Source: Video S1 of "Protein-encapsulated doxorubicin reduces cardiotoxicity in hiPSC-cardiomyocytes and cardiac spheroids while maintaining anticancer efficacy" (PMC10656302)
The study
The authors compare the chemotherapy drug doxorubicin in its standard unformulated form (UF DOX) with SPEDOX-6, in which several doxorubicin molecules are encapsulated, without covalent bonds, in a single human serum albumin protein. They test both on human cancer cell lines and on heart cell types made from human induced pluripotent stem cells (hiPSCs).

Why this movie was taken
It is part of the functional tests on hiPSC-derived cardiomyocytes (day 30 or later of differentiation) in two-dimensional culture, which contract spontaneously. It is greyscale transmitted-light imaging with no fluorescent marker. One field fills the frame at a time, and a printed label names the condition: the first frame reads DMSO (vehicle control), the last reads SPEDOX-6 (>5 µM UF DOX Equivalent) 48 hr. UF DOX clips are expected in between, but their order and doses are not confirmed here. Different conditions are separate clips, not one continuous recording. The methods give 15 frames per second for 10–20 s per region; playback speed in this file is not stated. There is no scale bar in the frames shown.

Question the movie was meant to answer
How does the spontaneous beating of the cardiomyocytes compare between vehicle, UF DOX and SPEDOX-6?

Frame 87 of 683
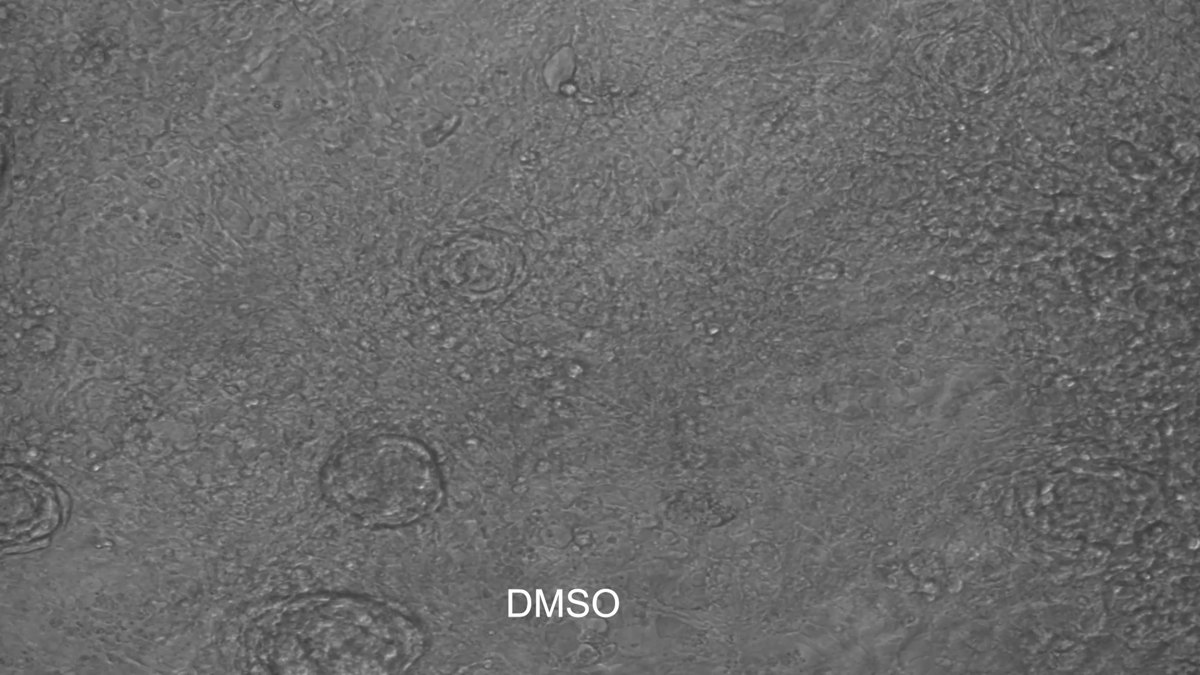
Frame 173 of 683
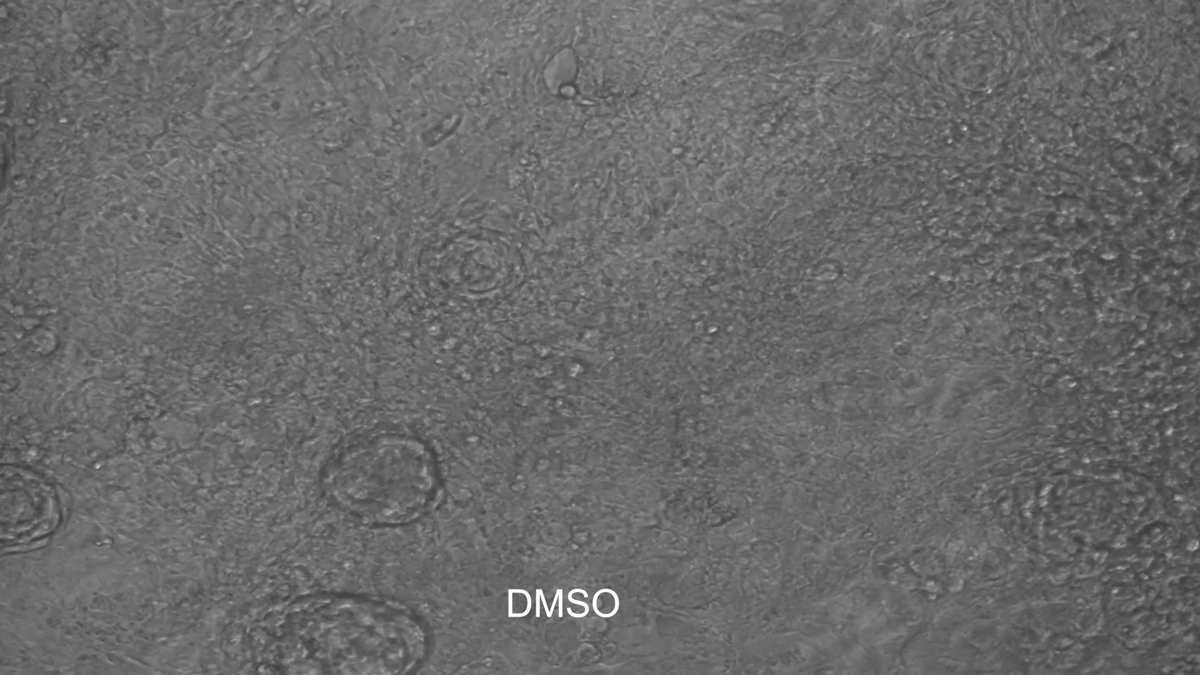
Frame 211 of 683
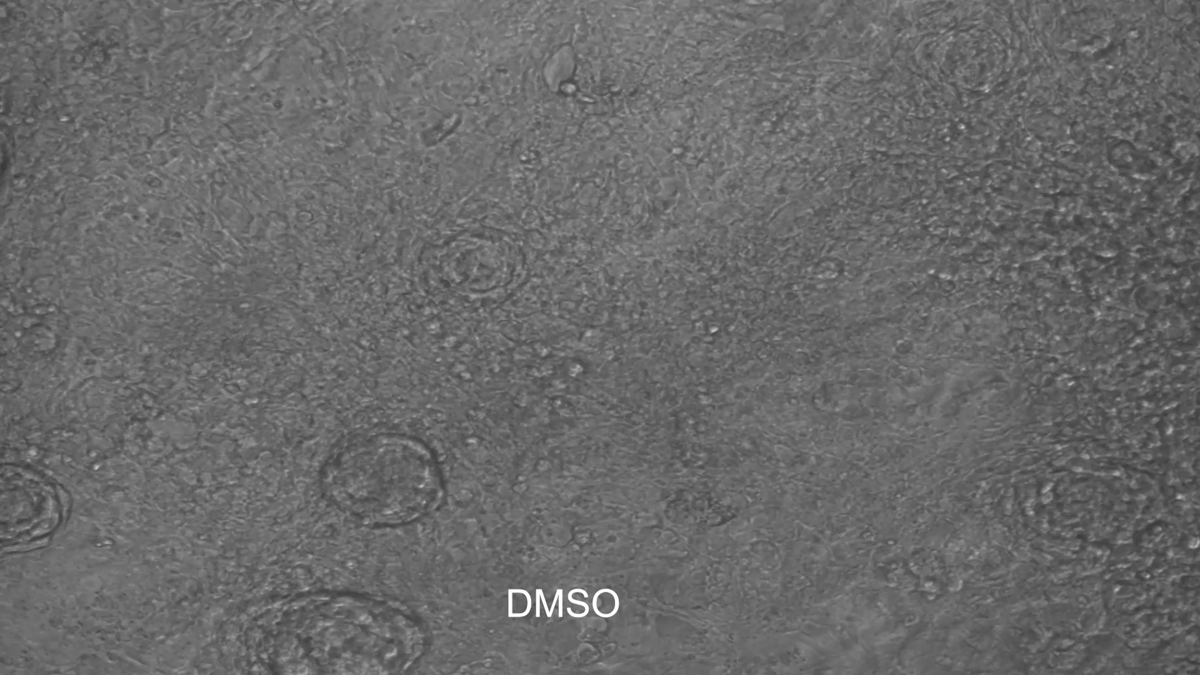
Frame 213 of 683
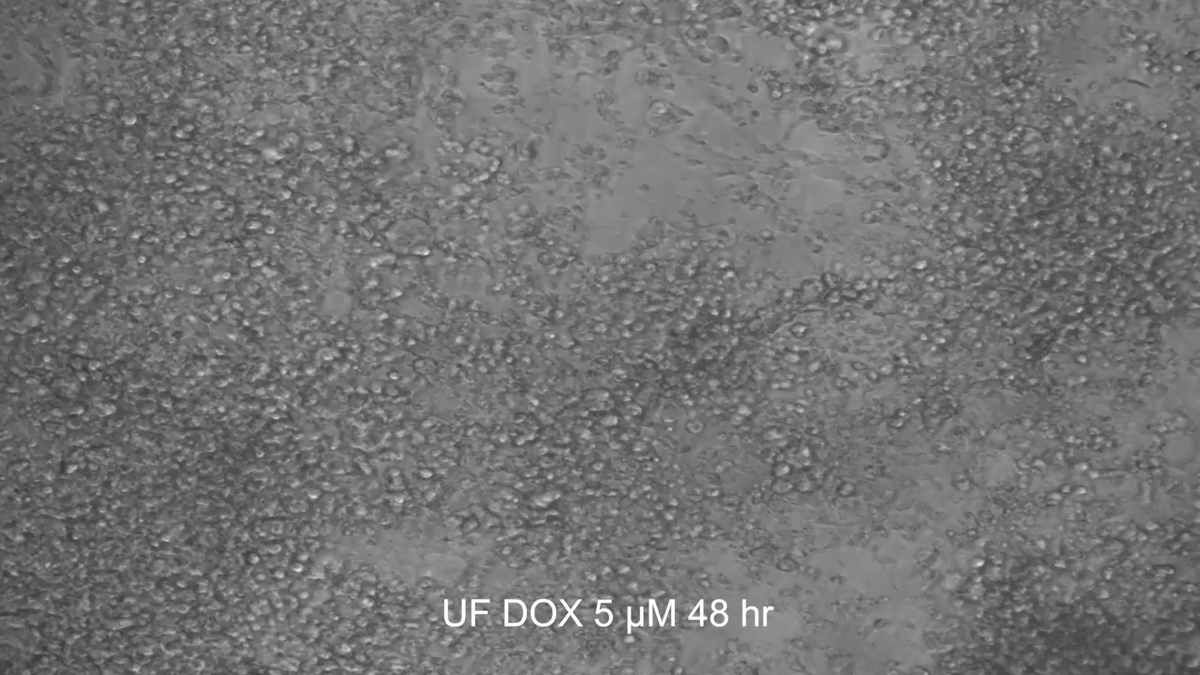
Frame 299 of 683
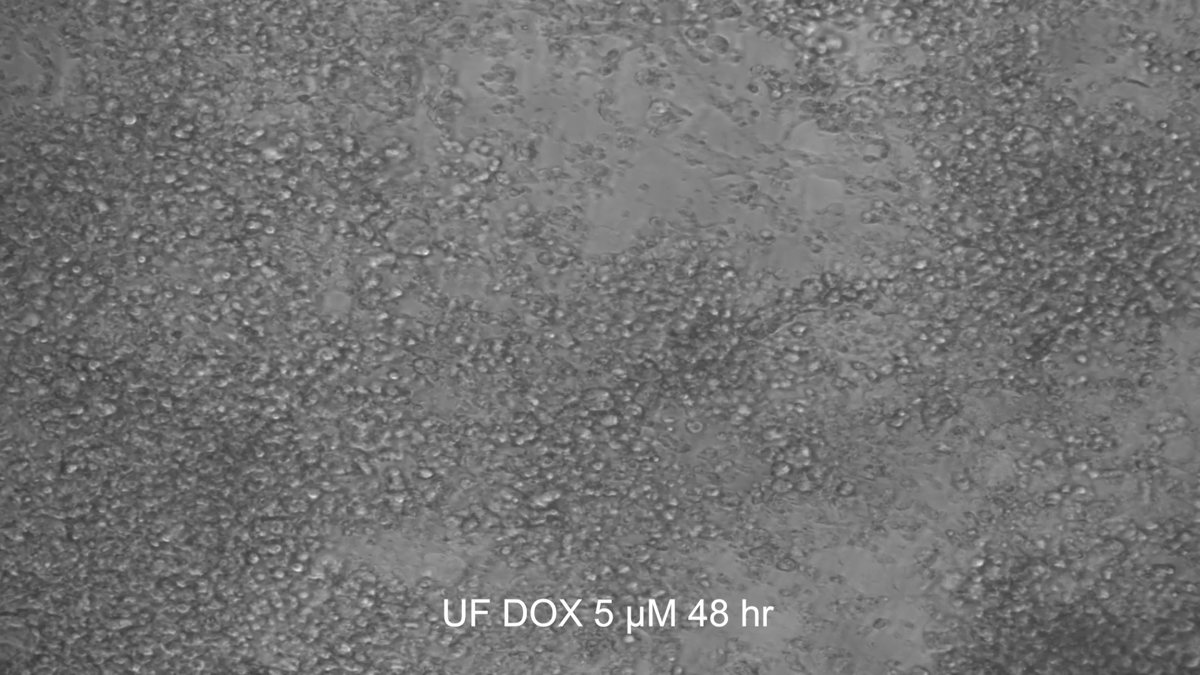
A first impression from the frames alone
The whole SPEDOX-6 beat cycle, not only diastole, is stretched by about 1.3 times. My notes put most of the longer SPEDOX-6 cycle in diastole, but their timings show proportional stretching. Onset-to-onset is about 152 versus 197 frames (about 1.3 times). Onset to half-recovery is about 21-22 versus 27-29 frames (about 1.3 times). Onset to near rest is about 30-34 versus 39-44 frames (about 1.3 times). Pacemaker slowing alone should mainly lengthen diastole. One common factor fits a global cause better: a cooler dish, a different capture or playback rate, or a general slowing of excitation-contraction coupling. If so, the difference may not be drug-related. It rests on two beats per clip with onset uncertainty of a few frames.

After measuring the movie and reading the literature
Slower drug-treated heartbeat looks nearly time-stretched
In one short clip of heart muscle cells given the albumin-packaged drug, both the gap between beats and the beat itself lasted about 1.3 times as long as in the one control clip, but the stretch is not even across the beat and its cause was not tested.

The tests that would settle the cause cannot be run: no temperature or timestamp per clip, one field per condition, no pacing. The test for an exactly even stretch came out against it.

Heart muscle cells that beat more slowly can rest longer between beats or run each beat more slowly. The first reader proposed that the SPEDOX-6 sheet runs its whole cycle about 1.3 times slower, and that a common cause such as a cool dish or a different frame rate fits better than the drug.

What is seen: I tracked tissue displacement in small blocks. Both SPEDOX-6 beats are wider than both vehicle beats (2 of 2 against 2 of 2). The single interval is 152.7 frames in vehicle and 196.2 with SPEDOX-6, a ratio of 1.285. Width at half height goes from about 18.4 to 23.4 frames, 1.27. One stretch of 1.26-1.29 brings the waveforms close together. Yet time near the peak barely changes (1.04), while rise (1.46) and fall (1.56) stretch more than the cycle.

What is inferred: a frame-rate error alone would scale every phase equally, so it is disfavoured, though differences between fields could blur that. Rate dependence alone looks too weak: a published field-potential correction predicts about 1.13 (my extrapolation to contraction). Temperature remains open: in a published study, period-normalised beats vary little between 24 and 36 °C, and about 4 °C of cooling would suffice by my estimate. The Methods state 37 °C.

Of four comparisons in three other movies, none clearly repeats the pattern. In 2D calcium imaging the cycle grows 1.8-fold but width about 1.15-fold. Spheroid cycles lengthen about 2.5-fold with widening of about 1.25-fold. Calcium spheroids narrow at an unchanged rate. Labelled sarcomeres change too little to test. These are different lines, formats and a later time. Figure 4N shows unchanged spheroid width, and Figures 3B-C show closer spikes and shorter field potentials. In favour of the drug, Figure 3A reports slower beating and Figure 3F longer sarcomere times.

The paper already plots these clips. Figure S2D contains matching MUSCLEMOTION traces in which the longer interval and wider beat can be read, without stating the ratio. Its axis corresponds to about 10 ms per movie frame, at odds with 15 frames per second, so its absolute times should not be trusted.

I conclude that near-proportional widening is real in this one pair of clips, is uneven, and is partly in the source paper. Culture or temperature differences (about 50%) and a drug effect (about 38%) cannot be separated.

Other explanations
(a) Real SPEDOX-6 effect, slower rate plus slower contraction and relaxation: about 38%. For: Figure 3A shows the 48 h beat rate at roughly 0.7 of DMSO (read from the plot, n = 4), close to the movie's 0.78; relaxation is the most stretched phase (1.56x); Figure 3F median sarcomere contraction and relaxation times are longer. Against: Figure 3C field potential is shorter (about 800 to 285 ms) and Figure 3B spikes are closer together at 48-72 h; calcium transients are about as long in Figure 3G; spheroid FWHM is unchanged in Figure 4N; S4 transients are narrower; one field per condition.
(b) Rate dependence only, a slower pacemaker lengthening the beat secondarily: about 7% as the whole cause. For: hiPSC-CM contraction-relaxation duration shortens as pacing rises (PMC7511828). Against: the best field-potential correction is ISI^0.47 (PMC5140066), predicting about 1.13x for a 1.285x cycle (inference; electrical, not mechanical), against the measured 1.27x. Not tested by pacing.
(c) Different capture or playback rate: about 5%. For: one stretch fits roughly. Against: a pure clock error must scale every phase equally, yet the top of the beat is 1.04x and the fall 1.56x. Field differences could mask it, so it is not formally excluded; no timestamps exist.

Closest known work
Nearest: PMC10656302 (source paper, opened), whose Figure S2D traces the same clips. What is left as new is only the measured ratios and their unevenness across the beat, in one pair of clips.
PMC10098744 (opened, passages): hiPSC-CM beats at 24-36 °C have period-normalised waveforms that vary little. Same: near-proportional scaling. Differs: temperature, no drug.
PMC7511828 (opened, passages): contraction-relaxation duration shortens with pacing rate. Same direction; no drug.
PMC5140066 (opened, passages): field potential duration scales with beat interval to about 0.47 power; electrical rather than mechanical.
PMC10686991 (opened, passages): free versus liposomal anthracyclines analysed with MUSCLEMOTION; reports rate and amplitude, and liposomal groups showed a modest increase in beat rate, not slowing. The passages read report no contraction duration.
PMC8904375 (opened, passages): doxorubicin raised engineered-tissue beating rate and sped calcium decay, the opposite direction.
PMC5805275 (opened, passages): MUSCLEMOTION method; advises >70 frames per second.

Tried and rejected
- Raw pixel difference from a median frame: rejected as a timing signal, because drift and keyframe jumps bend the baseline. Dense optical flow returned no output.
- Exactly uniform stretch: came out against, unequal phase ratios.
- Clock error as sole cause: disfavoured by the same ratios.
- Rate dependence as sole cause: predicts about 1.13x, not 1.27x (inference).
- Duplicate-frame padding of the SPEDOX-6 clip: no sign in the sampled frames; unsampled frames not checked.
- Stable proportional effect across the paper's other movies: 0 of 4 clear.
- Not runnable: original frame times, stage temperature, repeated fields, fixed-rate pacing.

